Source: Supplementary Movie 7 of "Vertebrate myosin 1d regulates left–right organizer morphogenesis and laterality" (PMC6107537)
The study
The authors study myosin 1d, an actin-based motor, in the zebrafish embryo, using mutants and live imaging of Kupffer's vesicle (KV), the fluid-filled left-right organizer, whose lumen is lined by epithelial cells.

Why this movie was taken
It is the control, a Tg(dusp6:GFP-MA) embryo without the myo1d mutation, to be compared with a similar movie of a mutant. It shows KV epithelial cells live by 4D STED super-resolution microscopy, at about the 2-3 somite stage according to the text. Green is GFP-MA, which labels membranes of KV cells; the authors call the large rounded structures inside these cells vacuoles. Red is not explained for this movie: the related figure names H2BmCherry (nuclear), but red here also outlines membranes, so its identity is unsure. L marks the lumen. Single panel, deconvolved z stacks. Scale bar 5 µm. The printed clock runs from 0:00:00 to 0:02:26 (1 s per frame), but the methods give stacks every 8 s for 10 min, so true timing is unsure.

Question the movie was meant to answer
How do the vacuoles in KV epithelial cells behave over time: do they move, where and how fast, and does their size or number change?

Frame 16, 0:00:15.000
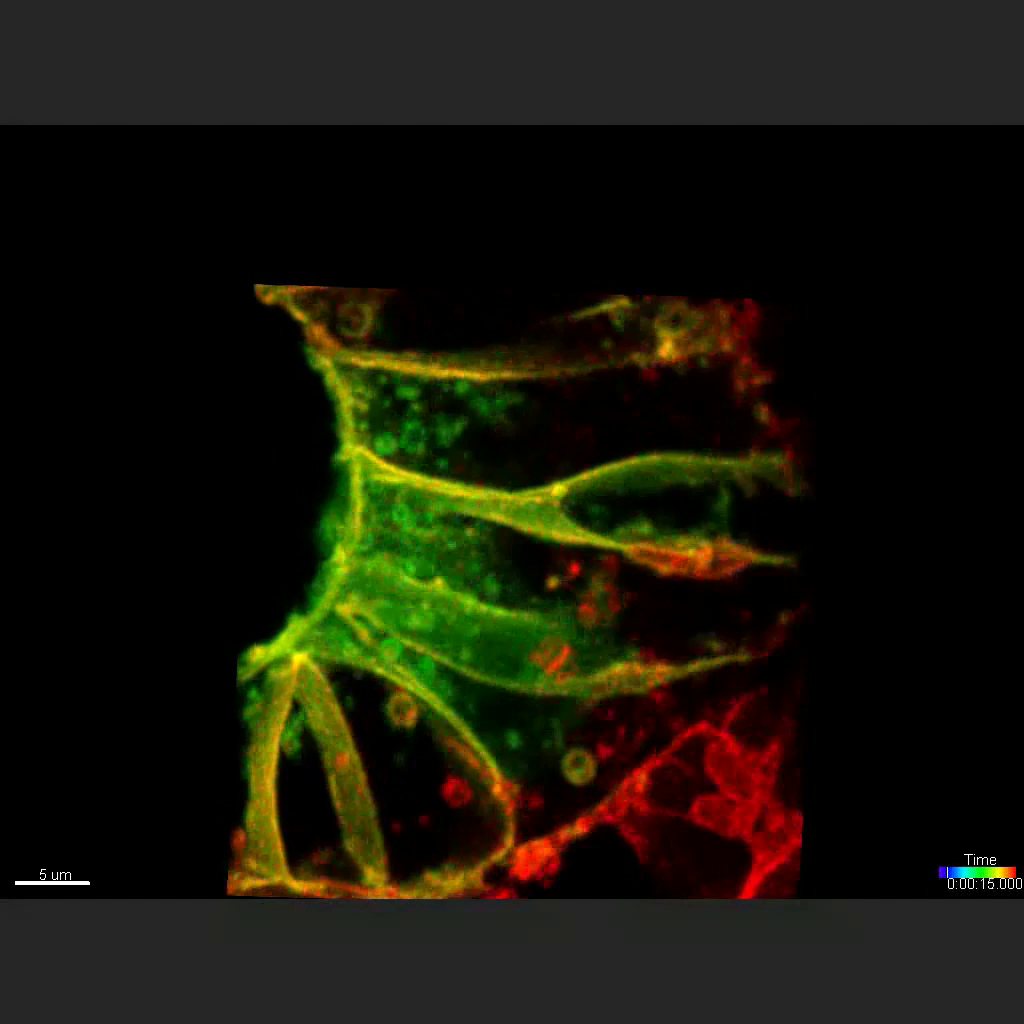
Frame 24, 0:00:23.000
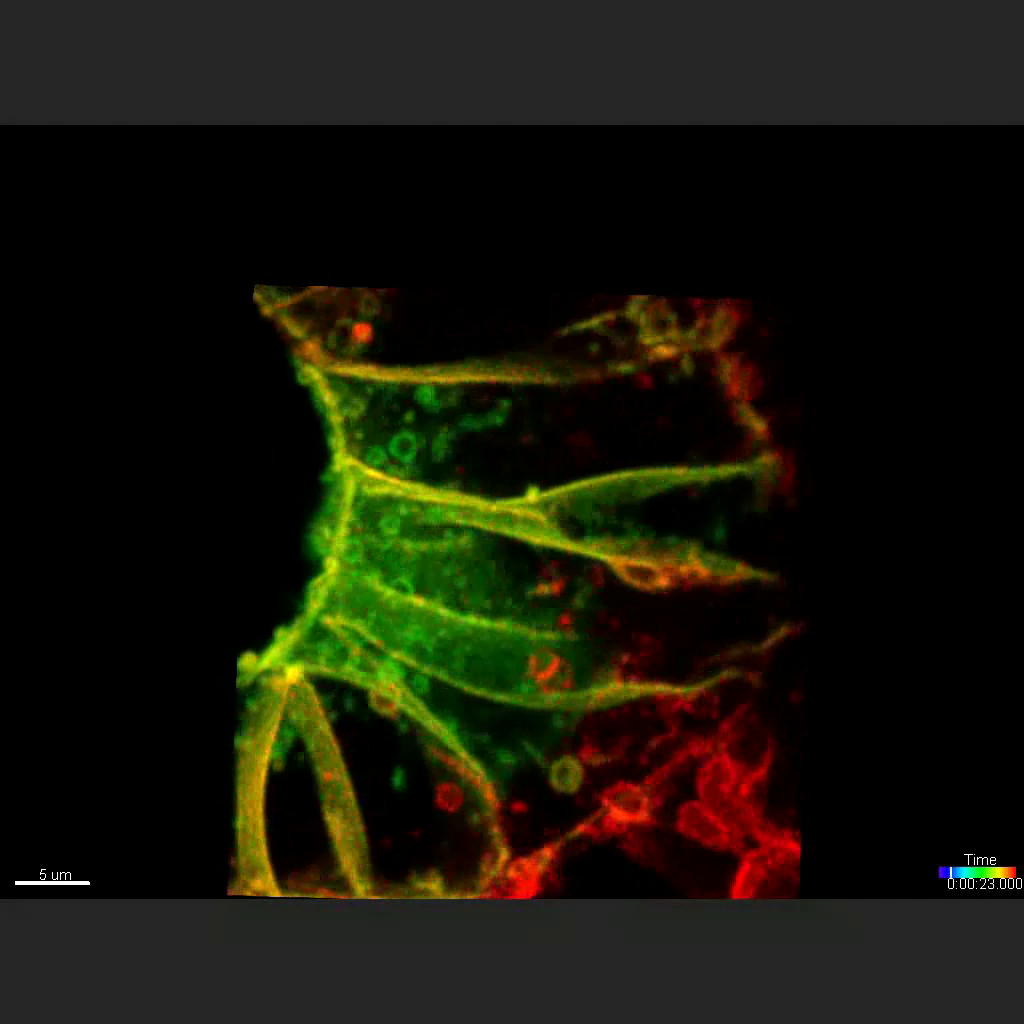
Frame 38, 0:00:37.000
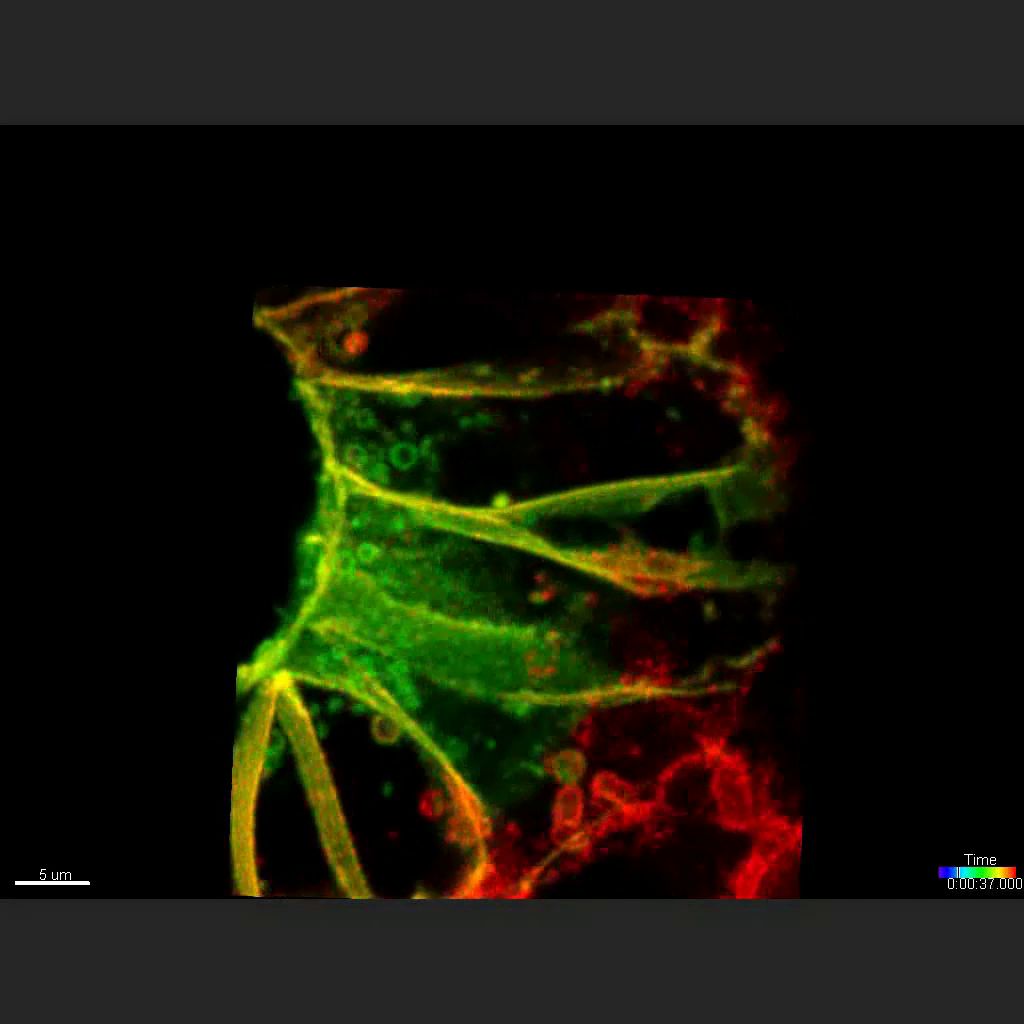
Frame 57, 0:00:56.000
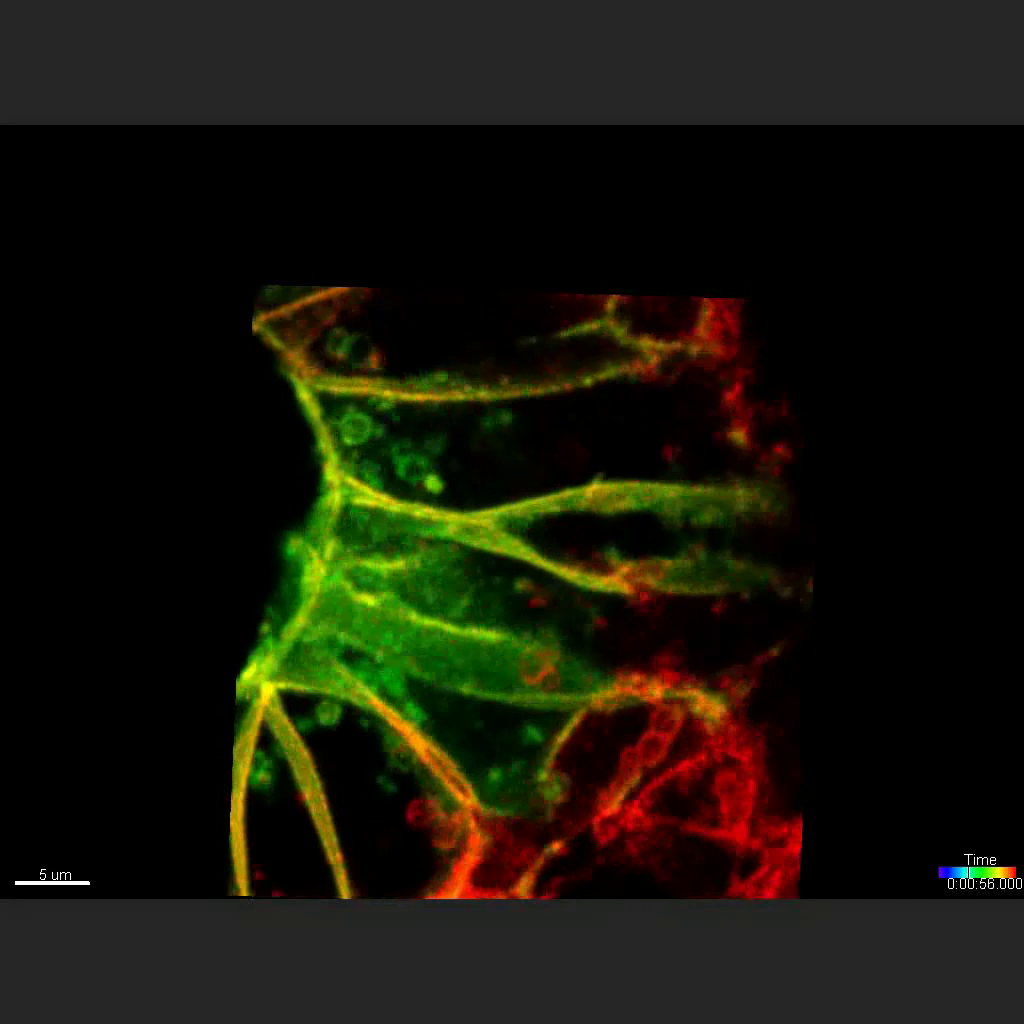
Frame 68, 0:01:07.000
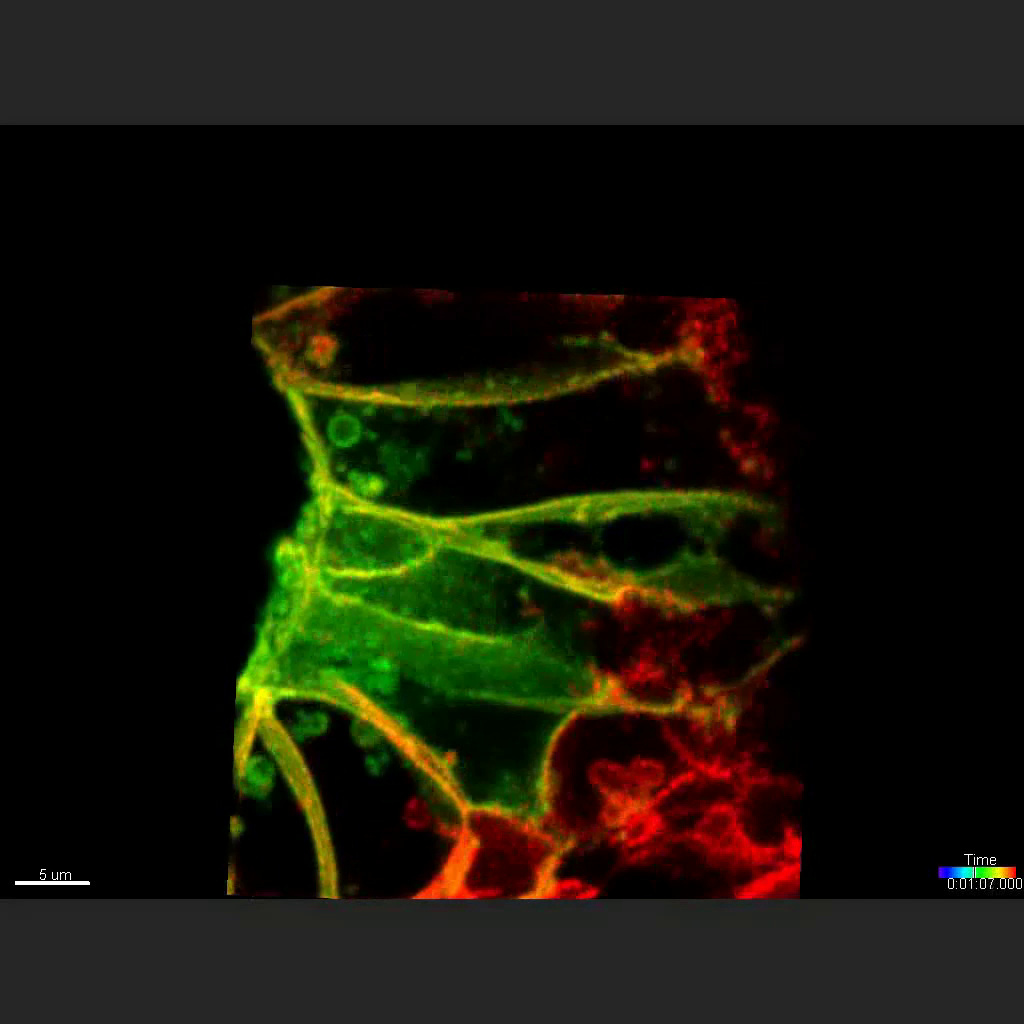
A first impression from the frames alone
A body on the lateral membrane comes free, runs apically and joins a subapical vesicle: a transcytosis-like route. Seen: a compact body about 1 µm across, carrying both markers, sits on the lateral membrane from about frame 13. It comes free at about frame 39 and travels about 8 µm apically by frame 68, while other vacuoles mostly jitter. It then lies against a fainter vesicle and becomes one profile about 2 µm across. Established: polarized epithelia can move membrane from lateral to apical surfaces. Inference: lateral membrane may supply the apical surface or lumen through such carriers, and an actin motor such as Myo1d could act at release, transport or fusion. The long pause on the membrane (about 25 frames) before the run suggests that release is a regulated step. Fusion is not separated from overlap in depth.

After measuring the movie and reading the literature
Membrane body leaves cell side, nears subapical vacuole
In one cell of one zebrafish embryo, a 1-micrometre membrane-coloured body appears at the side wall shared with a neighbour, comes free, travels about 8 micrometres towards the lumen and ends against, over or inside a vacuole just under the surface; the paper prints this same body as its example of vacuole transport but does not discuss its origin at the side wall.

What is missing comes first: this is one event, in one cell of one control embryo, in a rendered view. Raw stacks, a second event and molecular markers would be needed to prove release, fusion or transcytosis, and none is available here.

The event itself is real. A filled body about 1 µm across condenses at the fork of a lateral contact at frames 12-14, sits on the upper cell's side by about frame 20, and shows a dark gap from the membrane at frames 39-42. Measured from the apical vertex, so that tissue drift cancels, it goes from 11.4 µm at frame 39 to about 3.3 µm at frame 68, at up to 0.42 µm per frame. Of three ring vacuoles tracked alongside, two kept their distance and one moved 1.1 µm apically.

Two details of the first reading need correcting. The attached phase is no pause: the body creeps 3.3 µm with the moving fork, so a regulated release step is unsupported. And it first appears inside the bright wedge, only later on the upper side, which could mean uptake of contact membrane, even the neighbour's, or a change in depth.

Its colour favours a membrane origin: red-to-green mostly 0.53-0.86 when free, against about 0.8 for plasma membrane and 0.09-0.21 in four of five vacuole samples; the fifth, at 0.40, weakens the contrast. It meets a pale vesicle at frame 64 and forms a 2 µm profile by about frame 70. For 35 frames a bright core lies in or over a paler disc, and at frames 95-104 the two look off-centre again, against complete fusion. The core loses red while the membrane does not. Arrival at the lumen surface was not seen.

The source paper already uses this body. Fig. 3e prints it, from lateral membrane to apex, as its wild-type example of directed vacuole movement, and the text reports fusion of small vacuoles near the apical membrane. What is left is the undiscussed lateral origin, the membrane-like colour and the stay beneath the surface that the legend says it appeared to fuse with. The figure equates ten frames with ten seconds (by eye), while the Methods give 8 s per stack; if the Methods apply, the speed is about 52, not 420, nm/s. I cannot settle which.

It repeats in 0 of 3 other movies: the mutant STED movie is one different view without such a run, and the confocal movies are too coarse. The nearest other parallel I opened is double-membrane uptake at contacts. Verdict: one genuine event, already printed, whose lateral origin merits a test with mosaic membrane labels.

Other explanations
1. Ordinary endosome or vacuole passing in depth, only overlapping the lateral membrane before frame 39: about 25%. For: the wedge is membrane seen obliquely and the section drifts. Against: about 25 frames of co-movement with the fork, membrane-like colour.
2. Cross-over uptake of both neighbours' membranes in a double-membrane body: about 20%, a variant of the best reading. For: it condenses inside the wedge, then appears on the upper side; filled, membrane-coloured; later loses red, as degradation might. Against: overlap gives the same picture; about 1 µm is just above the 400-900 nm reported for claudin bodies.
3. Midbody remnant or bridge fragment: about 8%. For: KV midbodies become apical. Against: no division or bridge seen; KV midbodies are described as left in the lumen.
4. Different bodies entering in turn: under 5%; continuous size, colour and position, though frames 58-72 were hand-seeded.
5. Whole-tissue drift: excluded as sole cause; the run persists relative to the vertex and to 3 vacuoles.
6. Bleaching as cause of the red loss: unlikely alone, since membrane R/G stays nearly flat; depth change or mixing remain.

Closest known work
Nearest: PMC6107537 (opened; the source), same body and run in Fig. 3e; left over are the lateral-contact origin, the membrane-like colour and the stay under the surface.
PMC7062744 (opened, passages): in KV, Rab11 vesicles carry CFTR to the apical cytokinetic bridge, and midbodies become apical and end in the lumen. Same organ and direction; differs in carrier and in no lateral-membrane origin.
PMC5557494 (opened, passages): membrane and claudins of two cells taken up in 400-900 nm double-membrane vesicles in cultured cells. Similar contact origin; differs in tissue and in its lysosomal fate.
PMC5955935 (opened, passages): Myo1D in zebrafish KV; my search words for vacuoles and trafficking found nothing on such carriers.
Not opened, search openings only: PMC10212091 (Rab8/11/35 in KV), PMC9768590 and PMC8743267 (basolateral-to-apical transcytosis in cultured cells).

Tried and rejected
Automatic tracking past frame 62 (lost the body; re-seeded by hand). Total intensity as a fusion test: green rises by roughly a fifth to two fifths at joining but swings as much from frame to frame, and red is not kept; inconclusive. Mutant screen: only brief hits, no run. Confocal movies 5-6 as repeats: too coarse. Drift as sole cause: rejected by vertex frame and 3 control vacuoles. First reader's 25-frame pause: rejected, the body creeps 3.3 µm.

